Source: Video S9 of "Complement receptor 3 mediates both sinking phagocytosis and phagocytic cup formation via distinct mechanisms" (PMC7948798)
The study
The authors isolate resident peritoneal macrophages from wild-type or knockout mice, give them human red blood cells coated with antibody and/or complement, and film single encounters in 3D by spinning disk confocal microscopy to test how Fcγ and complement receptors handle the particles.

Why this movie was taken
It tests the role of the tyrosine kinase Syk in the response to complement. The macrophage is from a myeloid-restricted Syk conditional knockout mouse. The red cells carry IgM, which Fcγ receptors do not recognize, plus complement C3b/iC3b (deposited using C5-deficient mouse serum). Green: Alexa Fluor 488 anti-F4/80 antibody on the macrophage surface. Red: pHrodo Red in the red cell cytosol, a pH-sensitive dye that brightens as pH falls; its loss from a cell indicates lysis. Single panel, one x-y optical section, 30.5 × 30.5 µm, 113 time points 15 s apart (about 28 min), 37 °C. No clock or scale bar is visible in the two frames checked.

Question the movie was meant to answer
How does a macrophage lacking Syk interact with a complement-opsonized red cell, and what happens to the shape and position of both cells over time?

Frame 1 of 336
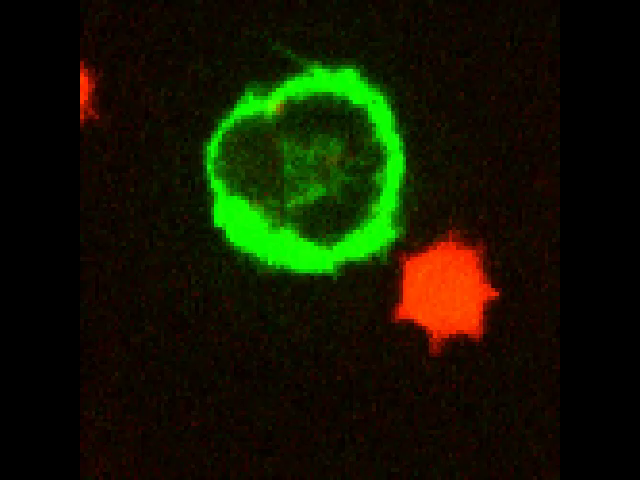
A resident peritoneal macrophage without Syk sits beside a complement-coated red cell, and in this optical section it has not yet clearly engaged it. Macrophages recognise iC3b mainly through the integrin CR3 (αMβ2), with CRIg contributing in some tissue macrophages. Bound receptors then have to signal to actin so that the membrane wraps the particle and closes into a phagosome. Syk is the kinase that carries Fcγ receptor signals from ITAM motifs to actin, but its role downstream of complement receptors is less settled. Because IgM does not engage Fcγ receptors, this encounter should test the complement route alone, asking which of capture, deformation and engulfment can proceed without Syk.

The macrophage is rounded, about 12 µm across. F4/80 outlines a continuous surface, thicker on one side, probably where membrane is folded or cut obliquely, and a fine filopodium-like process points away from the prey. Weak internal F4/80 signal may be endocytosed antibody or membrane infoldings. No cup or protrusion reaches toward the red cell, which lies a narrow gap away, though contact above or below this plane is possible. The red cell's strong, even pHrodo signal shows it is intact and unlysed. Its spiky outline is that of an echinocyte, a shape it had before any visible macrophage contact.

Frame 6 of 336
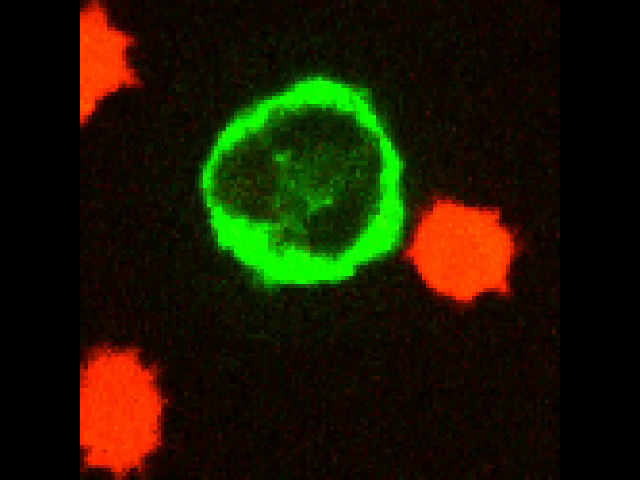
Over roughly 30 s, the macrophage still has not visibly engulfed or deformed the red cell, but the two have reached near-contact. The red cell shifts about 2-3 µm along the macrophage's flank and presents different spicules, so it is probably rolling or tumbling, and one spicule now points at the F4/80-labelled surface with almost no gap. If iC3b on that tip binds CR3, a few bonds could form a loose pivot before the broad adhesion needed for wrapping. This section cannot separate such a tether from chance proximity.

Passive motion is the simpler explanation for now: two other red cells drift into the area without touching the macrophage, whose own position barely changes. Its outline remodels only modestly and the fine process has left the plane, but no cup rises toward the prey. Steady pHrodo signal shows the red cell remains unlysed. The lack of engulfment cannot yet be blamed on missing Syk, because firm capture has not been shown.

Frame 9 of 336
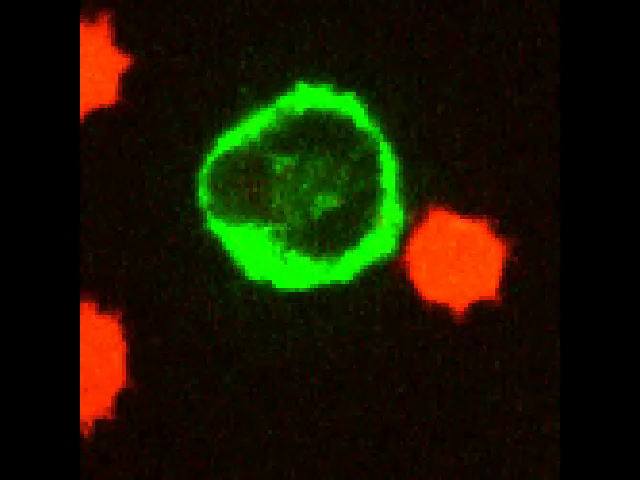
The red cell stays beside the macrophage over about 15 s, the first hint that complement may be holding it without Syk. It shifts well under 1 µm and turns little, with a side spicule still pointing at the same stretch of F4/80-labelled membrane. Meanwhile a red cell well clear of the macrophage travels about 3-4 µm. A few CR3-iC3b bonds at that tip could damp its motion while leaving it free to wobble. The evidence is weak, though: the other distant red cell also moves only slightly, so chance or settling on the substrate could explain the slow drift.

The macrophage's far margin becomes slightly more angular, so its cortex still remodels, but the membrane facing the red cell neither flattens against it nor rises into a cup. The red cell keeps its spicules and its even pHrodo signal, so it is neither visibly deformed nor lysed. At best this is tethering, before any phagocytic response.

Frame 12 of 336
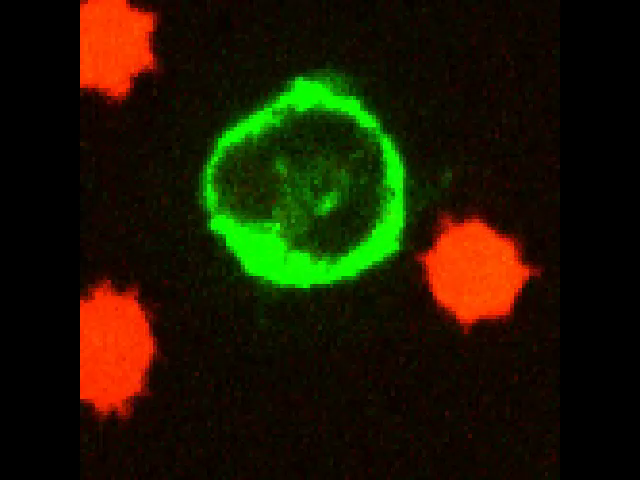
The red cell has come away from the Syk-deficient macrophage, so any earlier complement bonds were too few or too brief to hold it in this plane. Over about 15 s it moves roughly 1.5 µm off the flank, opening a gap of about 1 µm where a spicule had almost touched the membrane. The two distant red cells share a similar component of drift while the macrophage hardly moves, so gentle fluid flow past an anchored macrophage probably carried all three. This weakens the tethering suggested in the last note; the earlier slow drift was more likely chance.

The macrophage neither follows the prey with a cup nor flattens at the former near-contact. Very faint F4/80 signal beyond its flank and a hazy fringe on another margin could be thin ruffles or processes mostly outside this section, but neither clearly reaches the red cell. The red cell keeps its spicules and pHrodo signal, so it leaves intact. Capture has yet to occur, so this interval says little about Syk.

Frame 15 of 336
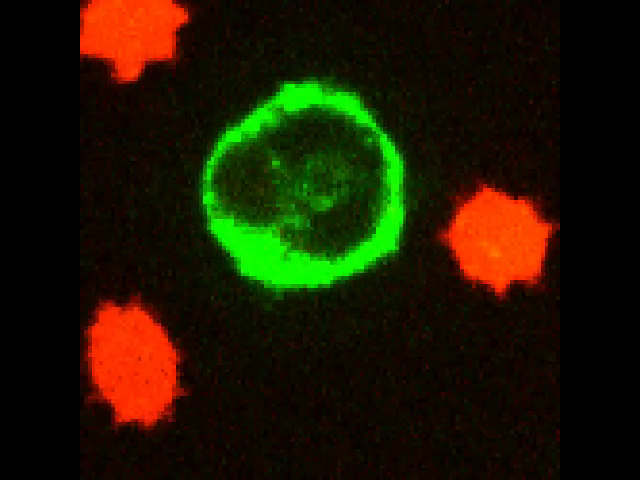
The Syk-deficient macrophage is still losing its target. Over about 15 s the unlysed red cell moves roughly 2.4 µm, widening the gap to about 2.5 µm, so any complement bond in this plane has now clearly failed or never formed. All three red cells shift about 1.5-2 µm in the same direction while the macrophage stays anchored, which supports fluid flow over stage drift. Their sideways components differ, however: the nearest red cell moves along the macrophage's flank while one distant cell moves the opposite way. Thermal motion of free cells this size, about 1 µm over this interval, plus uneven flow could account for that.

The macrophage makes no pursuit, cup or polarised extension. The very faint F4/80 signal beyond its flank has gone, so any process there has probably retracted or left the section. Its internal F4/80 spots rearrange, perhaps as endosomes or membrane folds move, showing an active cell. Prey supply, rather than missing Syk, still limits the encounter.

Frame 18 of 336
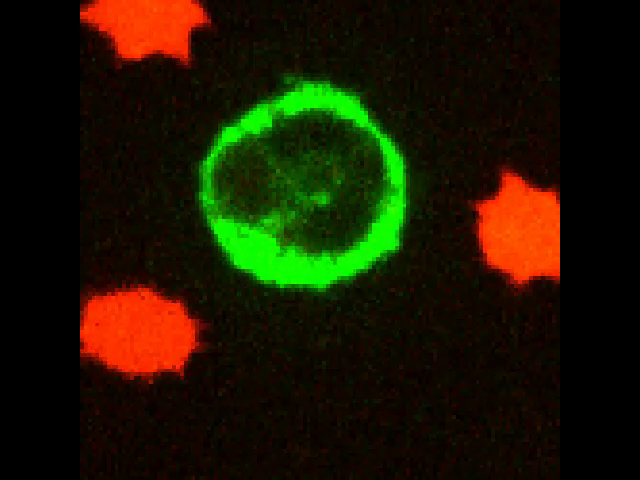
The Syk-deficient macrophage has now lost its nearest prey, while another red cell drifts into range, so encounters here are still set by passive transport and not by capture. Over about 15 s the first red cell moves about 2 µm further off, and the gap grows to about 4.5 µm. The red cell on the opposite side moves about 2 µm and closes to about 4 µm from the macrophage. All three red cells share a component of this drift while the macrophage stays put, as expected for free cells in gentle flow past an anchored one.

The approaching cell's long axis swings through most of a right angle. With no contact visible in this plane, that is probably tumbling of a flattened cell, not deformation by the macrophage. Its pHrodo signal stays even, so it is unlysed.

A faint F4/80-labelled tuft appears on the macrophage margin as a fainter fringe elsewhere disappears. This is probably ordinary ruffling, since neither points clearly at prey. The dependence on Syk remains untested.

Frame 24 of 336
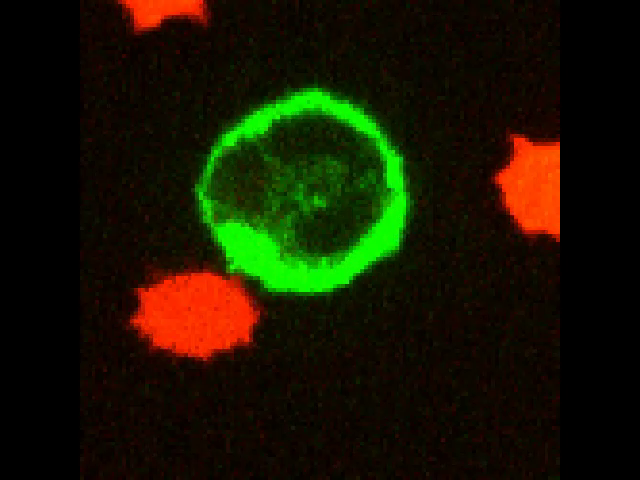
The Syk-deficient macrophage makes its first apparent contact with a complement-coated red cell, so early capture can now be followed. Over about 30 s the prey closes a roughly 4 µm gap. It moves little at first, then advances about 3 µm within one 15 s step and meets the thick F4/80-labelled margin. The other two red cells do not share that jump toward the macrophage, so uniform flow is a poor explanation.

Just before the jump, faint F4/80 signal lies in the gap facing the prey, and afterwards a small membrane nub sits at the contact. A thin process, partly out of plane, might have bound iC3b through CR3 and drawn the cell in by retracting, but uneven flow or a large thermal step could also deliver it.

No cup has risen, and the red cell rocks without clear deformation or loss of pHrodo signal. Whether receptors hold it depends on whether the contact lasts.

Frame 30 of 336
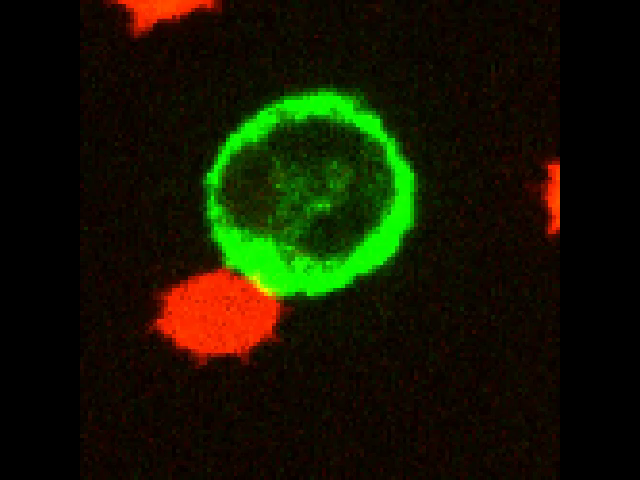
Without Syk, the macrophage now seems to hold the red cell through complement and build a broader contact. Over about 30 s the prey slides and presses in, moving roughly 1 µm relative to the macrophage. The touching point becomes a face about 3 µm long, with no spicules visible along it. F4/80 and pHrodo signals now overlap there, as expected if the membranes are tightly apposed or stacked obliquely in depth, so overlap alone does not show uptake.

In the second 15 s step a free red cell on the far side drifts about 3 µm away, while the prey shifts under 1 µm and stays in contact. Repeated CR3-iC3b bonds would explain this retention, and more bonds could recruit as the surfaces conform, though flow pressing the prey inward is not excluded.

The macrophage raises no cup around the prey, which keeps its free spicules and pHrodo signal. The evidence so far favours early adhesion without Syk, and leaves engulfment open.

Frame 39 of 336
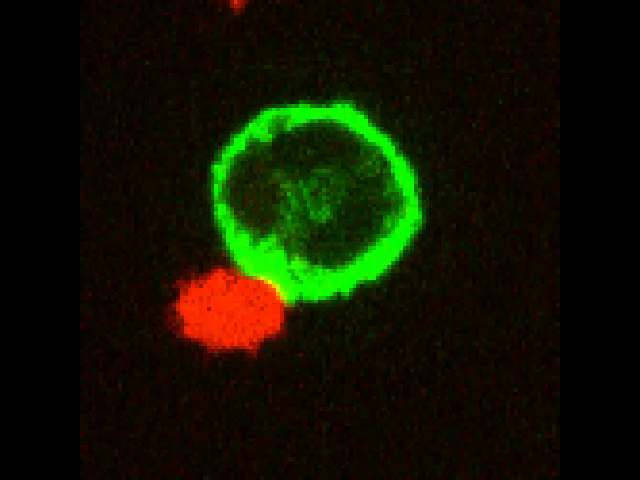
The Syk-deficient macrophage keeps its hold on the red cell for about another 45 s, which strengthens the case for complement adhesion over chance contact. One free red cell leaves the field and another shifts several micrometres along its edge, yet the prey stays seated against the same F4/80-rich margin as the macrophage itself drifts only about 0.5 µm. Many CR3-iC3b bonds sharing the load would explain this stability.

The contact face is now roughly 4 µm long and slightly curved, and F4/80 signal reaches a little way round one shoulder of the prey. This could be the start of a shallow cup, or simply soft membrane conforming to a bound surface.

The prey's far end draws in, shortening its profile by about 1 µm, and several spicules disappear from view. Tilting of the flattened cell out of plane is as likely as compression. Its strong pHrodo signal shows no lysis, and most of its surface remains uncovered, so engulfment is not yet evident.

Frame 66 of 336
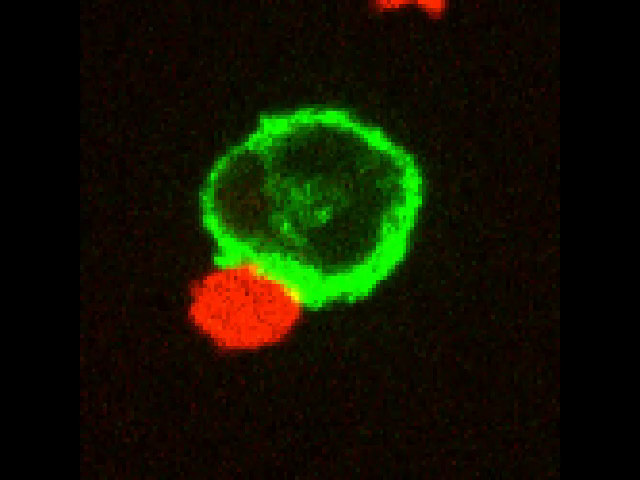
Over about 2¼ min the Syk-deficient macrophage turns the adhesion into a shallow dent, the first clear sign of a shape response to the complement-coated cell. The contact widens from roughly 4 to 6 µm, mostly in the second half of the interval. The macrophage margin becomes concave around the prey, with a small F4/80-labelled ledge at one shoulder but no protruding cup, while the prey shifts about 1 µm along the margin and stays seated.

CR3-iC3b bonds could be zippering the surfaces together as actin or myosin draws the prey inward, but adhesion to soft membrane alone might also make this dent. The F4/80-rich band beneath the contact thins, probably as folds flatten or slide aside and supply membrane to the dent.

The prey first rocks in depth: for about 1½ min its section is up to a fifth smaller and its edge blurred, with spicules still showing. In the last 45 s the section recovers and the outline turns smooth as the contact broadens. Membrane tension could erase the spicules, but because the prey is swinging back at the same moment, tilting may hide some. Strong, even pHrodo signal shows that it is unlysed, and about two-thirds of its outline is still free, so uptake is incomplete.

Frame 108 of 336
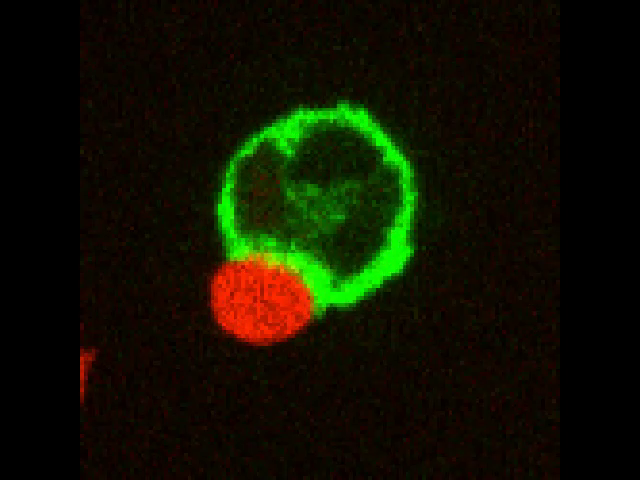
Without Syk, the complement-coated cell sinks deeper into the macrophage's margin, so the response goes beyond simple holding. Over about 3½ min the prey moves 1-1.5 µm toward the macrophage's centre. It barely advances for the first 1½ min, makes most of the gain over the next 1½ min, then pauses. In the last 30 s or so the F4/80-labelled contact becomes a smooth concave arc, about 9 µm measured along its curve, and a thin lip extends past one side of the prey. Continued CR3-iC3b bonding with actin-driven pulling would explain the sinking, though rotation of the pair could bring a deeper part of the pocket into this section.

The prey becomes rounder, and a small peak that pointed into the contact is lost, probably as tension smooths it or it tilts. Its pHrodo signal looks slightly dimmer, perhaps from bleaching, reduced thickness in the section or a minor leak. It shows neither abrupt lysis nor the brightening expected with acidification. More than half of the prey's outline is still uncovered, so no phagosome has closed.

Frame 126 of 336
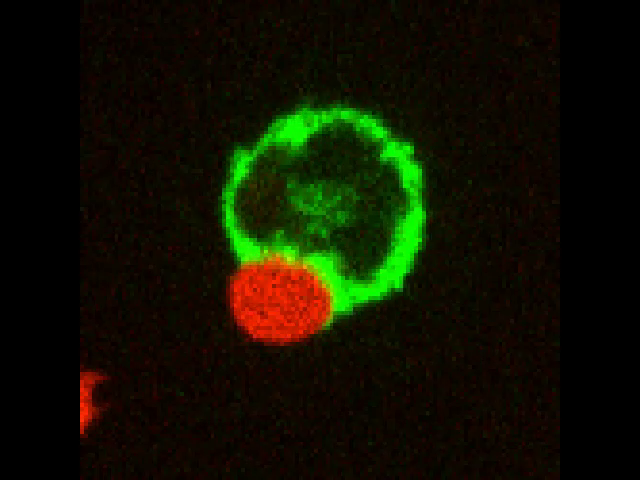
Without Syk, the macrophage keeps taking in its complement-bound prey at a slow, steady pace over about 90 s. The prey settles 0.2-0.6 µm deeper and slides a similar distance along the macrophage margin. The F4/80-lined contact lengthens by about 1.5 µm to some 10-11 µm, roughly half of the prey's outline, as the lip past one side creeps forward. Surface bonds that break and reform, as CR3-iC3b bonds would, allow a held particle to slip sideways while more of it is drawn in. Rotation of the pair could contribute to so small a change.

The macrophage is active elsewhere too: small F4/80-labelled ruffles rise on margins away from the prey, so its cortex can probably still drive protrusions. They are not focused into a tall cup here.

A free red cell drifting in remains spiky while the captured one stays smooth, favouring contact-related smoothing over a change in the medium. The prey's pHrodo signal stays strong, so it is unlysed. A rounded region inside the macrophage has carried faint pHrodo-channel signal since the movie began, so it does not show new uptake; it could hold remains of an earlier meal.

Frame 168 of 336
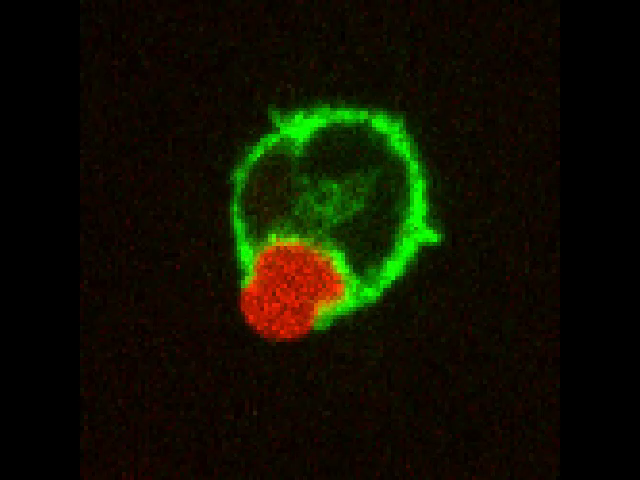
Without Syk, the macrophage covers more of its complement-bound prey and begins to squeeze it into an hourglass. Over about 3½ min the prey's inner end goes roughly 0.7 µm deeper while its outer end finishes about where it began. A F4/80-labelled lip extends along one flank in the first 1½ min. The prey then begins to indent beneath its tip, and in the last 35 s or so a sharp notch forms there, with a shallower one at the opposite rim. Its profile narrows from about 6.5 to roughly 5 µm at this waist, which lies level with the macrophage's rounded outline, leaving one lobe inside the cell and one outside. F4/80 now borders about two-thirds of the prey's outline.

Notches at both rims suggest active constriction, probably by an actomyosin-rich opening working against CR3-iC3b bonds. A stiff adhesive rim closing over soft prey could also pinch it. In other Syk-deleted macrophages taking up complement-coated red cells, the prey likewise squeezes through a narrow opening as an hourglass, described as sinking phagocytosis (PMC8191298). The F4/80 band thins around much of the macrophage, perhaps as folds unfold to supply membrane.

A passing free red cell stays spiky and unpinched. The prey's strong pHrodo signal shows it is unlysed, and its outer lobe is still exposed.

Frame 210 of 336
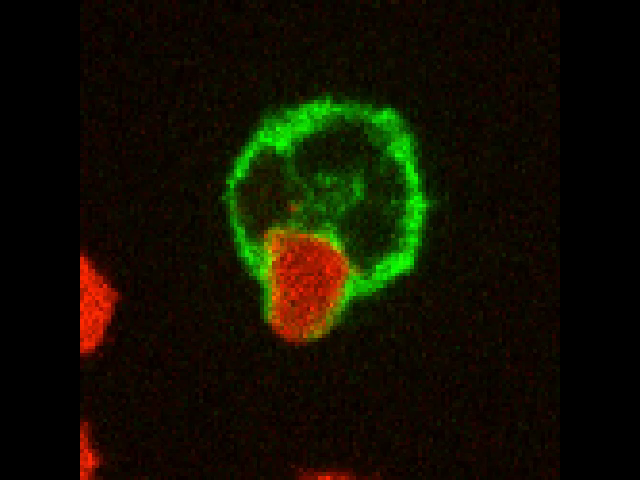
Without Syk, the macrophage first lets more of its complement-bound prey through the waist and then draws a thin membrane sleeve over the part still outside, bringing uptake close to completion in this plane. In the first minute the waist holds at the level of the macrophage's outline, its second notch deepening as the one beneath the lip softens. Meanwhile the share of the prey's section lying within that outline rises from nearly 60% to about 70%. That fits prey being squeezed inward past a fixed ring.

After that the prey hardly moves in, yet F4/80 keeps advancing along both outer flanks until it borders more than four-fifths of the outline, leaving little but the tip without clear label. The prey's far end shifts by less than 0.5 µm, so here a thin layer of membrane is probably spreading outward along CR3-iC3b bonds, driven by actin. The waist gives way to a tapered plug about 7.5 by 5 µm as the ring moves off it or the pair rotates.

Prey pHrodo signal is dimmer than in newly arriving free cells, perhaps from bleaching or slight leakage, but the cell is not lysed. In the last 15-30 s a small pHrodo-positive spot appears inside the macrophage about 1 µm ahead of the prey. It could be a vesicle, a shed red cell fragment or an out-of-plane part of the prey. Neither closure nor acidification is shown.

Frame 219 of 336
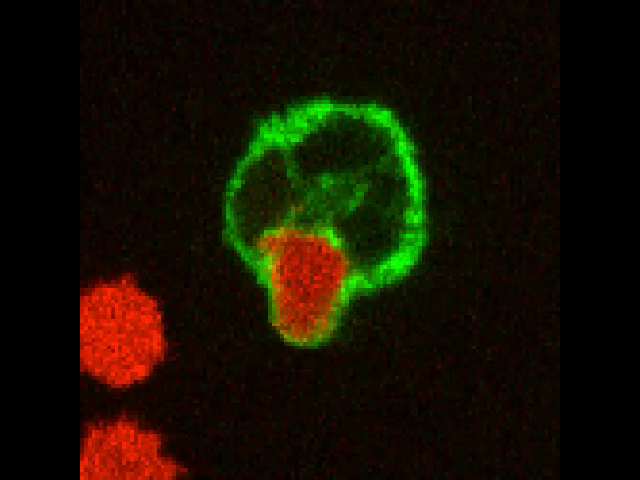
Without Syk, the macrophage appears to bring its sleeve together over the tip of the complement-bound prey, so in this plane the red cell is now enclosed. F4/80 reaches a little further along the outer flanks for the first 30 s. In the last 15 s or so it joins into a thin, nearly continuous line around the tip, while the prey itself barely moves. Cup edges advancing on CR3-iC3b bonds, probably pushed by actin, would fit. Free red cells nearby have no F4/80 rim, so the line is more likely macrophage membrane than stray antibody.

The prey still bulges about 3 µm beyond the macrophage's body, so wrapping has outpaced inward movement. Its inner end spreads slightly to one side, perhaps under squeezing from the rim.

A continuous line in one section cannot prove that the phagosome has sealed, since a gap could remain above or below. The pHrodo signal persists without brightening, so lysis and acidification are not evident.

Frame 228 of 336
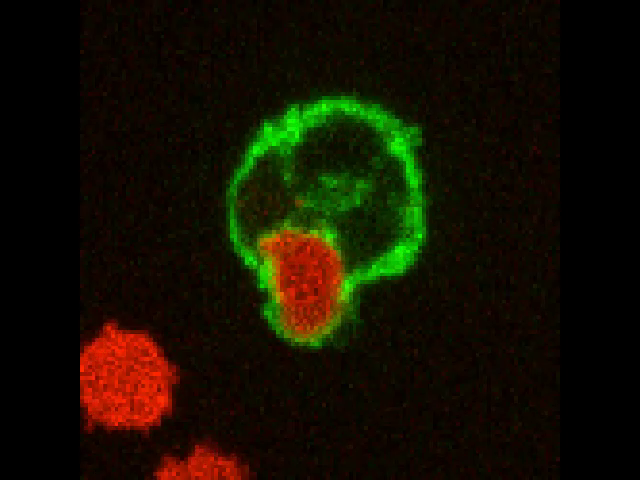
Without Syk, the macrophage keeps the complement-bound prey wrapped and thickens its covering, so the enclosure seen in this plane holds and was not a one-moment overlap. Over about 45 s, F4/80 stays continuous around the tip and becomes broader, most clearly by the end, along one outer flank. A faint tuft of F4/80 also appears beside the opposite flank. Further membrane delivery or small ruffles on the sleeve, probably actin-driven, would fit, as would a more oblique cut through it.

Wrapping still runs ahead of inward transport: the prey stays within about 0.5 µm of its place and keeps bulging from the body. The macrophage's margin beside its neck flattens and draws back slightly, so the cortex is remodelling without yet pulling the prey inward. Nearby free red cells drift 3-5 µm, so the prey remains firmly held.

Its pHrodo signal persists without brightening, so the cell has neither lysed nor visibly acidified. Sealing above or below this section is still unproven.

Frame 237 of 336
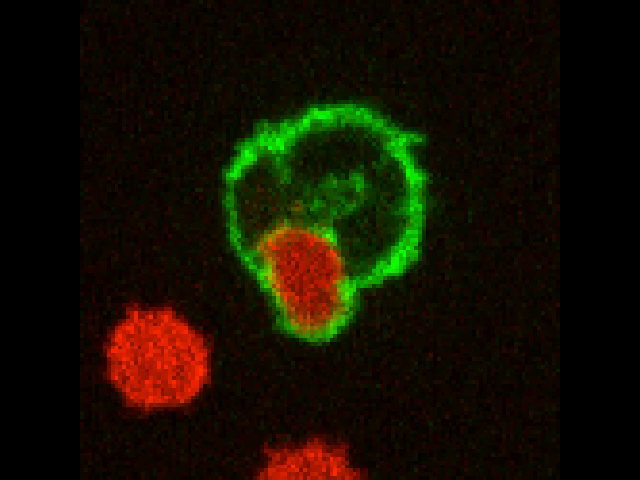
Without Syk, the macrophage consolidates its covering over the complement-bound prey, with at most a slight gain in inward seating. Over about 45 s, the faint F4/80 tuft beside one outer flank gives way to a more distinct rim, so it was probably a ruffle or oblique fold that merged with the sleeve. On the other side, the step between body and sleeve flattens into a nearly straight margin, as cortical tension, perhaps from actomyosin, would produce over a tight covering.

The outer tip lies only about 0.5 µm closer to the macrophage's far margin, too little to separate slow inward pulling from rotation. The prey's inner end loses its sideways point and rounds off, probably as squeezing eases or the prey turns. Free red cells move roughly 2.5 and 7 µm while the prey stays held.

The pHrodo signal neither disappears nor brightens, so the enclosed cell remains unlysed without visible acidification, and sealing in depth is still unproven.

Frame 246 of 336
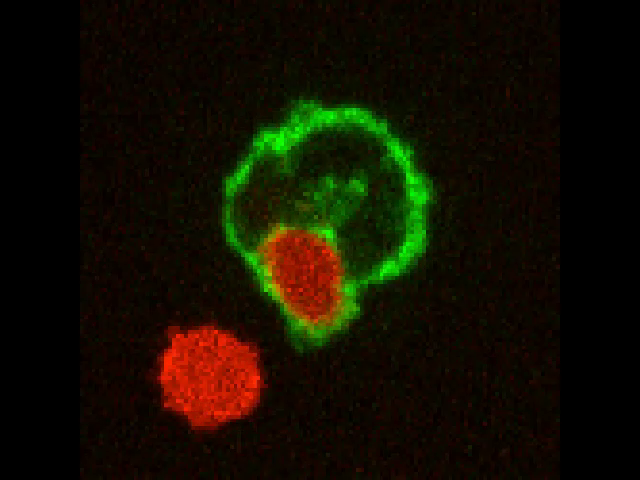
Without Syk, the macrophage keeps sending membrane out over its enclosed prey, so the covering still remodels after closure in this plane. Over about 45 s, mostly the second half, the F4/80-labelled cap at the prey's tip thickens from roughly 0.7 to 1.5 µm, with a dimmer, uneven outer edge and another small bulge on one flank. Sleeve edges that meet and ruffle beyond the prey, probably by actin assembly, would fit, as would an oblique cut through a fold.

The prey's outer tip draws back about 0.4 µm while its inner end stays put, leaving a shorter, smoother oval. That favours gentle squeezing or tilting over inward transport of the whole cell. A ruffle also rises on the macrophage's opposite margin as a process elsewhere disappears, so protrusion is not confined to the prey.

A free red cell drifts about 3.5 µm and nears the sleeve, but does not touch it. The prey's pHrodo signal is essentially unchanged, so neither lysis nor acidification is evident.

